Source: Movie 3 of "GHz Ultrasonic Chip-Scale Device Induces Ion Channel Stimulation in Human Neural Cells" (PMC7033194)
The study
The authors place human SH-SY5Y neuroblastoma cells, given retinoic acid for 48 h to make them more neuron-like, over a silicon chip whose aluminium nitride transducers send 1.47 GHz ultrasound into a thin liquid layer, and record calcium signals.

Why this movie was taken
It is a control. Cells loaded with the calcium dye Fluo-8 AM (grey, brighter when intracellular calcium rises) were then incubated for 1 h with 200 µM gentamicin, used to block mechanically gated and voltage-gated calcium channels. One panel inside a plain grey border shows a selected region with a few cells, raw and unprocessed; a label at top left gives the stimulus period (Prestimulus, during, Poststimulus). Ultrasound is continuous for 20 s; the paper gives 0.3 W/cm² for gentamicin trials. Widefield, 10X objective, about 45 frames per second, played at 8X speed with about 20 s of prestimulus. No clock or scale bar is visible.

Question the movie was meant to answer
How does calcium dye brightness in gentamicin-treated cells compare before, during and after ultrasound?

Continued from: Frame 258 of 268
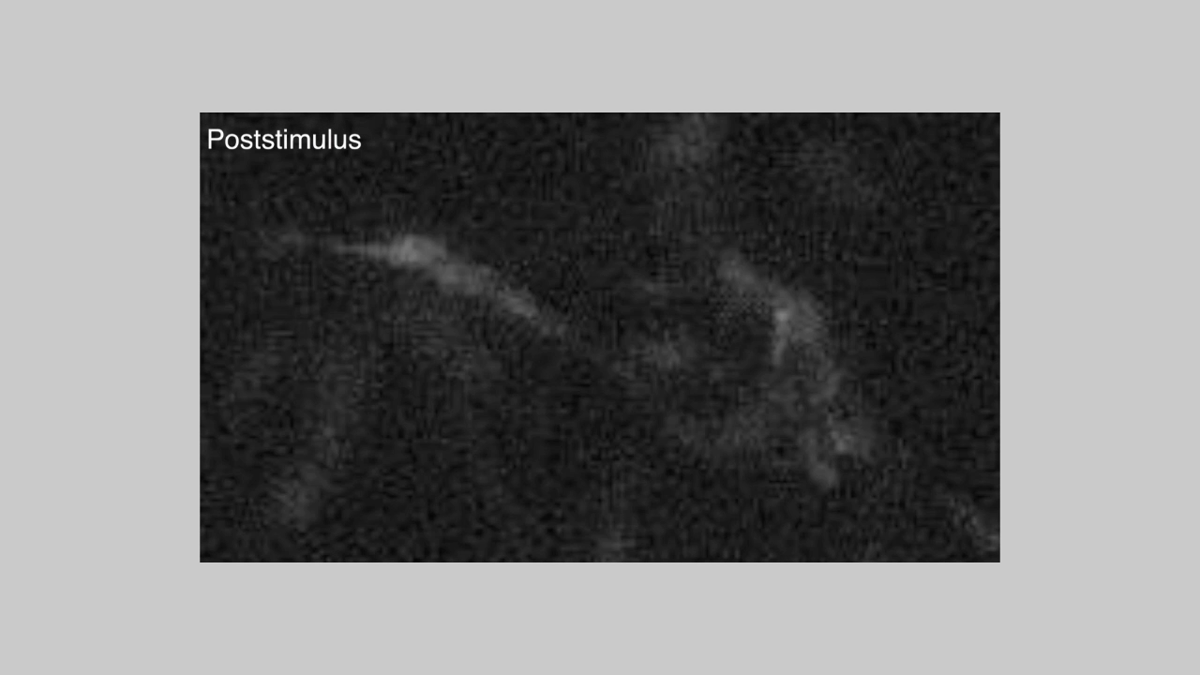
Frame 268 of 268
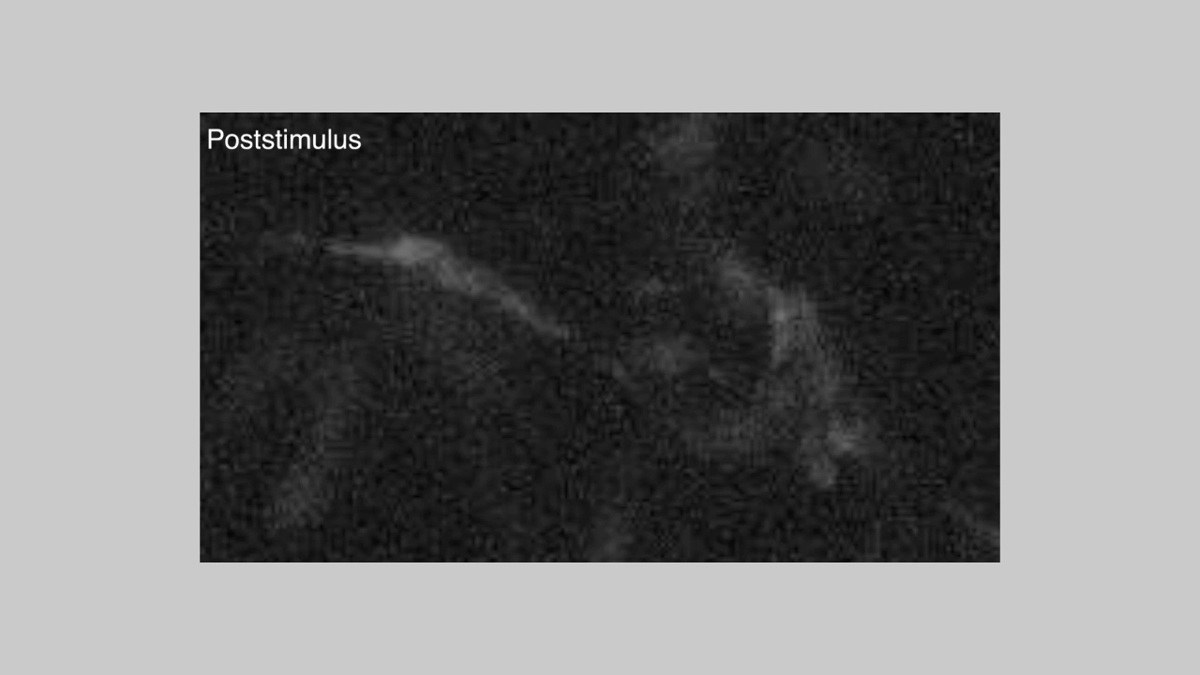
The cells end the recording without a calcium response, with leak and removal probably still balanced over these last 3 to 4 s, roughly 40 to 60 s after ultrasound. Fluo-8 in the spindle-shaped cell and the neighbouring group shows no rise or spread, and finishes about 27 to 30% below its starting brightness. The spindle cell's sharper outline and the group's softer strip at the very end are changes of single frames on top of that fade, so they do not show a process growing or local calcium clearing. The cell body and tapering processes remain intact, which still argues against gross injury, though later effects would fall outside this recording.

Gentamicin probably acts mainly on channels from outside, but it may not stay there: in cochlear hair cells a labelled form enters within tens of minutes through open mechanotransduction channels (PMC3144223). Uptake was not measured here, so effects inside the cell remain possible. Block may also be incomplete; in vestibular hair cells 300 µM gentamicin cut an L-type calcium current by about two thirds (PMC4013660). Quiet cells here therefore fit a channel block without proving it.

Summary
These gentamicin-treated SH-SY5Y cells showed no calcium rise to ultrasound, with pumps and exchangers presumably matching a small leak. Ultrasound could raise calcium by straining the membrane and opening mechanically gated channels, directly or by depolarising it enough to open voltage-gated ones; gentamicin can block both kinds. Fluo-8 in the spindle-shaped cell and neighbouring group faded slowly from the start: to about 88 to 90% before the stimulus (frames 1 to 72, roughly 20 to 30 s), about 83 to 85% by the end of the nominal 20 s of ultrasound (frames 73 to 121), and about 70 to 73% after a further 40 to 60 s (frames 122 to 268). The time ranges are needed because the quoted baseline and stimulus lengths imply different frame intervals. The slope did not change when ultrasound came on or went off. No cell body flashed, passed on a wave or showed a delayed rise, so neither large calcium entry nor large store release is supported. The spindle cell kept its tapering processes, showing no gross injury. Channel block fits, but so do cells that would never have responded.

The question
Calcium dye brightness in these cells falls steadily before, during and after ultrasound, and no response stands out from that fall. Allowing for the fade, any sustained rise is below a per cent or so in the whole group and the spindle cell's brightest part, and less well limited in dimmer parts. Frames 1 to 69 give the baseline, frames 73 and 107 the onset and later stimulus, and frames 122 to 268 switch-off and the wait. In the three companion movies, whose captions do not mention gentamicin, a few cells reach more than twice their baseline, some only tens of seconds after the stimulus; this recording waits long enough to catch most such delays. Whether gentamicin caused the quiet is still not proven: those are other fields and settings, only some of their cells respond, and few cells are shown here. Matched untreated cells, and an ionophore to prove this dye can respond, would settle it.

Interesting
The shared fade is probably bleaching, dye export or falling illumination, because separate cells, thin processes and blurred cells lose similar fractions. A quicker step of about 4 to 5% near frames 44 to 52, before ultrasound and in step in the spindle cell and the group, is probably lamp or focus. I am fairly confident, but a slow calcium fall in all cells is not excluded. A no-ultrasound control, varied light exposure and probenecid would help distinguish these.

One very faint patch at the far end of the group roughly doubles during ultrasound, peaks near frames 108 to 128, then weakens while shifting outward. It could be a process or fragment moving, perhaps by streaming, or a local calcium rise; I lean toward movement, with low confidence. A calcium-insensitive dye imaged alongside would separate them.

The cells showed no clear spontaneous calcium events before ultrasound. The cells that later respond in the companion movies also look quiet beforehand, so retinoic acid-treated cells may simply rest quietly, rather than gentamicin silencing them. Longer recordings with and without the drug would test this.

